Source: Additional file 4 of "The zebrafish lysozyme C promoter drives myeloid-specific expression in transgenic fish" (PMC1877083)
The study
The authors use about 6.35 kb of the zebrafish lysC promoter to drive EGFP or DsRED2 in stable transgenic fish, intending to make a macrophage reporter, and examine where the labelled cells are and how they behave in living embryos and larvae.

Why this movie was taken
To look in more detail at a labelled cell inside a tail blood vessel. The larva is a 6 days post fertilization lysC::DsRED2 / fli1::EGFP double transgenic; no wound or treatment is mentioned for this movie. DsRED2 (red, may look orange) reports lysC promoter activity; fli1::EGFP (green) marks vascular endothelium. Single panel, time-lapse confocal, anterior to the left, in the region of the caudal vein. Each frame is a summed Z-stack, one every 20 s, over about 9 min; the printed clock runs from 0 to 540 sec. The blue dot and line were added by the authors to track one cell. No scale is given.

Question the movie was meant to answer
What does the labelled cell do over time relative to the vessel wall?

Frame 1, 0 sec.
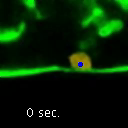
The caudal vein returns blood from the tail toward the heart, which lies anteriorly, and its thin endothelium, labelled by fli1::EGFP, is both the channel wall and a surface leukocytes can hold onto. Here that endothelium forms a continuous thin sheet on one side, probably the ventral wall, with thicker endothelial pieces opposite that are likely parts of the vein's branching plexus. The dark space between is presumably lumen, where the unlabelled red cells would pass unseen.

The lysC::DsRED2 cell is a myeloid leukocyte. The reporter was designed for macrophages, but lysC activity alone does not exclude a neutrophil. In other vertebrates, leukocytes leave the flow by selectin-mediated rolling, then integrin-mediated arrest, crawling and sometimes exit through the wall. The movie asks which of these, if any, this cell does without a deliberate wound.

At the start, the leukocyte rests against the inner face of the endothelium along a broad, flattened base, while its rounded body bulges into the lumen and one corner points anteriorly, in the expected direction of flow. That shape suggests adhesion, with the corner either a small protrusion or membrane drawn out by shear. One frame cannot separate rolling from arrest or crawling, and the summed stack hides contact in depth.

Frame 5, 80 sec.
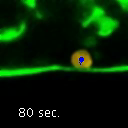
The leukocyte is holding its place on the endothelium while remodelling its shape. Over 80 s its centre shifts by only about a tenth of its own diameter, mostly away from the wall and very slightly posterior, against the expected flow. Rolling leukocytes in other vessels usually travel many cell lengths in that time, so this looks like firm adhesion, probably through integrins, though flow itself is not visible here.

The anterior corner withdraws by 40 s and the cell rounds up over a narrower base, with a small bulge on its posterior side near the wall by 60 s. Steady shear should have kept a passively stretched corner extended, so its loss favours an active protrusion pulled back by actomyosin, although the cell turning could look similar. The narrower base probably means less contact, with no sign of exit through the wall.

Across the lumen, one fli1::EGFP-positive structure draws in its posterior end and becomes more compact, from cell remodelling or a shift in depth.

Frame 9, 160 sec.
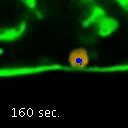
The leukocyte stays attached to the endothelium and begins to creep anteriorly, in the expected direction of flow, but by only about a seventh of its diameter in 80 s. It does so in two small steps, one by 100 s and one between 140 and 160 s, with almost no movement between, and together they reverse the slight posterior drift noted earlier. The bulge on the posterior side near the wall is drawn in with the first step, so the rear of the base moves forward. This probably reflects actomyosin contraction with local release of adhesion, though flow could also be pushing a cell held by yielding bonds.

By 140 to 160 s the cell narrows and raises a blunt peak on its lumenal, posterior side. Slow forward rolling could carry a bulge upward in this way, but the cell travels too little for that much rotation without slipping, and its brightest lysC::DsRED2 region stays on the posterior side near the wall, so reshaping fits better. The leukocyte remains on the lumenal face, and the endothelium beneath it shows no opening or exit.

At 160 s a small fli1::EGFP-positive body without clear lysC::DsRED2 appears in the lumen anteriorly. It was absent 20 s earlier, so it is probably a cell or fragment carried in the blood.

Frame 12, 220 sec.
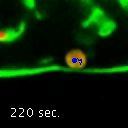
The leukocyte remains adherent while reabsorbing its lumenal bulge, then makes another small step anteriorly. The peak has relaxed into a smooth dome by 180 s, before the cell advances appreciably, and is not seen travelling over the front as it would on a rolling cell. The dome has settled back toward the wall by 200 s. This supports the earlier reading of active reshaping, probably cortical actomyosin pulling the surface back into a rounder form.

Most of the advance comes between 180 and 200 s, then stops. The wall does not drift along the vessel, so the whole step of about a seventh of a cell diameter is movement over the endothelium. Stop-and-go movement fits bonds releasing and re-forming beneath the cell, whether it crawls or yields to flow. The nearly circular outline, with no evident leading protrusion, makes polarised crawling less convincing now, and the wall shows no exit.

Ahead of the leukocyte, a dim fli1::EGFP-positive patch strengthens on the lumenal side of the wall, probably an endothelial process or a weakly labelled cell coming into depth. At 220 s a second lysC::DsRED2 signal appears anteriorly, overlapping plexus endothelium. It is probably another leukocyte arriving, but the summed stack cannot place it inside or outside the vessel.

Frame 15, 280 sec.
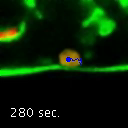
The leukocyte resumes its anterior creep along the endothelium, covering about a third of its diameter in 60 s while the wall itself barely shifts. It advances in every 20 s interval, furthest between 260 and 280 s. In that last step the cell also flattens slightly over a clearly broader base. This spreading probably adds new integrin-endothelium contacts, which makes crawling more plausible than in my last note. Flow deforming a yielding, tethered cell remains possible, and there is still no clear leading lamella or passage through the wall.

The second lysC::DsRED2 cell extends posteriorly, against the expected flow. Its tip advances rapidly by 240 s, about half the tracked cell's diameter in 20 s, then stalls near the bend in the plexus endothelium while the signal behind it fills in. That elongated shape and direction suggest active migration along the endothelium, unlike the compact tracked cell, though its side of the wall remains unresolved.

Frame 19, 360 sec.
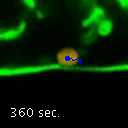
The tracked leukocyte still holds the endothelium but loses its spread shape, advancing anteriorly by little more than a tenth of its diameter to 340 s and then slipping back very slightly by 360 s. A small corner rises on its lumenal, posterior side at 320 s and is gone 20 s later, so the surface is still being reshaped. By 360 s the cell is taller and rounder over a narrower base. The spreading noted at 280 s therefore did not develop into sustained crawling. Probably some integrin contacts were released while cortical tension rounded the cell, although flow on a yielding tether remains possible. The wall beneath stays continuous, with no exit visible.

The second lysC::DsRED2 cell shortens: its posterior tip stays near the plexus bend while its anterior end draws in, leaving a compact body by 340 s. Rear contraction of a migrating cell could do this. By 360 s its signal is gone, although the fli1::EGFP-positive endothelium remains. Loss within 20 s could mean detachment into flow or migration out of the imaged depth. Bleaching is unlikely, because the tracked cell keeps its signal.

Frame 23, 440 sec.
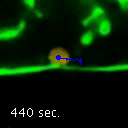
The leukocyte makes its longest sustained advance so far, creeping anteriorly along the endothelium by nearly half its diameter in 80 s while the wall stays put along the vessel. It steps forward by 380 s, pauses until 400 s, then moves in two further steps, probably as integrin bonds form at the front and release at the rear. If the cell is about 10 µm wide, this is about 3 µm per minute, slower than the roughly 10 µm per minute of neutrophils crawling in inflamed mouse venules [PMC4007766] and far below usual rolling speeds. Yet the cell stays rounded without a clear leading lamella, so flow dragging a yielding attachment is not excluded. A small lumenal corner on its posterior side at 420 s smooths by 440 s, consistent with continued cortical reshaping. The cell shows no passage through the wall.

At 400 s an elongated fli1::EGFP-positive body without lysC::DsRED2 lies near the wall posterior to the leukocyte, and it is gone 20 s later. It is probably a weakly labelled cell passing in the blood, which would mean the lumen beside the leukocyte is still perfused.

Near the plexus, a dim fli1::EGFP-positive structure becomes bright, then compact and rounded by 420 s, through endothelial remodelling or movement into the imaged depth. The second lysC::DsRED2 cell does not return, supporting its departure.

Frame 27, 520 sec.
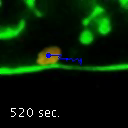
The leukocyte backs up, nearly loses its hold on the wall, then makes its fastest anterior move of the movie. Between 440 and 480 s it slips posteriorly by about a fifth of its diameter, mostly in the first 20 s, and becomes taller and narrower, undoing part of the last advance. From 480 to 520 s its centre travels nearly three-quarters of a diameter while the endothelium stays put.

At 500 s the cell is stretched along the vessel and most of its underside appears clear of the wall, closest beneath its middle, over a slight rise in the endothelium. By 520 s the anterior part lies down on the endothelium with a broad contact, and the posterior end is raised. Actin-driven protrusion, new adhesion ahead and release behind could produce this sequence. However, a crawling cell usually keeps its front against the substrate, so the near-complete lift fits better with flow swinging an elongated cell forward around a narrow tether before it catches the wall again. The summed stack could hide contact at another depth. The leukocyte remains on the lumenal face, with no visible breach of the wall.

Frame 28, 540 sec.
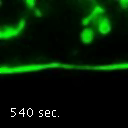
The leukocyte has most likely let go of the endothelium and been carried away by the blood. Its lysC::DsRED2 signal, bright at 520 s, is absent everywhere in view at 540 s, while the fli1::EGFP-positive wall and plexus stay almost unchanged, so neither bleaching nor a large focus shift explains the loss. In the preceding 520 s the cell moved net only about one and a half diameters, and never more than about 0.4 diameter in 20 s. Leaving the view anteriorly would take nearly three diameters within 20 s, so it requires a sudden change of speed. Failure of its last adhesive bonds under flow would provide that, although the release and direction of travel were not captured and sideways movement out of the imaged depth is possible.

The wall is continuous, with no labelled cell beyond it, so exit into tissue is unlikely. The cell's near lift-off at 500 s and raised posterior end at 520 s now look like stages of a weakening attachment, even though its front still lay broadly on the wall in the last view. Overall, the cell adhered, reshaped, crept anteriorly in fits and starts, then probably returned to circulation.

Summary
The caudal vein carries blood anteriorly, and its fli1::EGFP endothelium gives leukocytes a surface on which adhesion competes with shear. A lysC::DsRED2 leukocyte was already against the lumenal face at 0 s. To 80 s it held its place, withdrawing an anterior corner and rounding up. From 80 to 440 s it crept anteriorly, the expected flow direction, in small steps with pauses (such as 100–140, 200–220 and 380–400 s), spreading at 280 s and rounding again by 360 s. It slipped posteriorly from 440 to 480 s, then advanced fastest from 480 to 520 s, nearly lifting off the wall at 500 s and lying down again anteriorly at 520 s. It was gone at 540 s. Integrin bonds turning over beneath a contractile cortex probably explain this, with flow contributing an unknown share. A second lysC::DsRED2 cell appeared at 220 s, extended posteriorly by 280 s, compacted by 340 s and was gone at 360 s. Small fli1::EGFP-positive bodies appeared in the lumen for single frames at 160 and 400 s, probably carried by blood. The wall stayed continuous throughout.

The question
The movie answers this partly. The leukocyte stays on the lumenal face from 0 to 520 s, changing shape and moving net about one and a half diameters anteriorly, with pauses and one clear reversal. The frames at 0, 160, 280 and 440 s show this slow, interrupted movement, far below usual rolling speeds elsewhere. It then leaves between 520 and 540 s, most likely detaching into flow, though the departure itself was not captured. No frame shows exit through the wall. Active crawling, slow rolling with slippage and flow-dragged tethering cannot be fully separated, because flow speed, adhesion molecules and surface rotation are not reported and depth is summed. One cell cannot show what is typical.

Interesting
1. The leukocyte slipped back, nearly lifted off at 500 s, touched down again and then vanished. Adhesion may fail in stages, with a narrow tether allowing brief recapture before release. Confidence is low, from one event. Fast imaging with labelled F-actin and tracked red cells, with integrin blocked or flow slowed, would test this.

2. The tracked leukocyte carries EGFP-channel signal throughout its body, even away from the wall, nearly as strong as its DsRED2 (about 0.8 to 1.0 of it). In the reddest parts of the second cell the ratio is only about 0.35, and lysC::DsRED2 cells outside the vessels in a companion wound movie show about 0.2 to 0.4. A fixed bleed-through therefore does not explain the difference. The cell could retain fli1 activity or EGFP, come from a different myeloid subset, or have less mature DsRED2. Confidence is moderate that the cells differ and low about why. Single-transgenic controls, separate channels and macrophage versus neutrophil markers would help.

3. Across the lumen, fli1::EGFP-positive structures became compact, and two rounded bodies stood there by 440 s, persisting at 540 s. They could be endothelial processes in cross-section, rounding endothelium, or fli1-positive blood progenitors lodged in the plexus. The compaction is clear, but cell identity is uncertain. Unsummed stacks, nuclear labels and a stem-cell reporter such as cd41 would distinguish them.

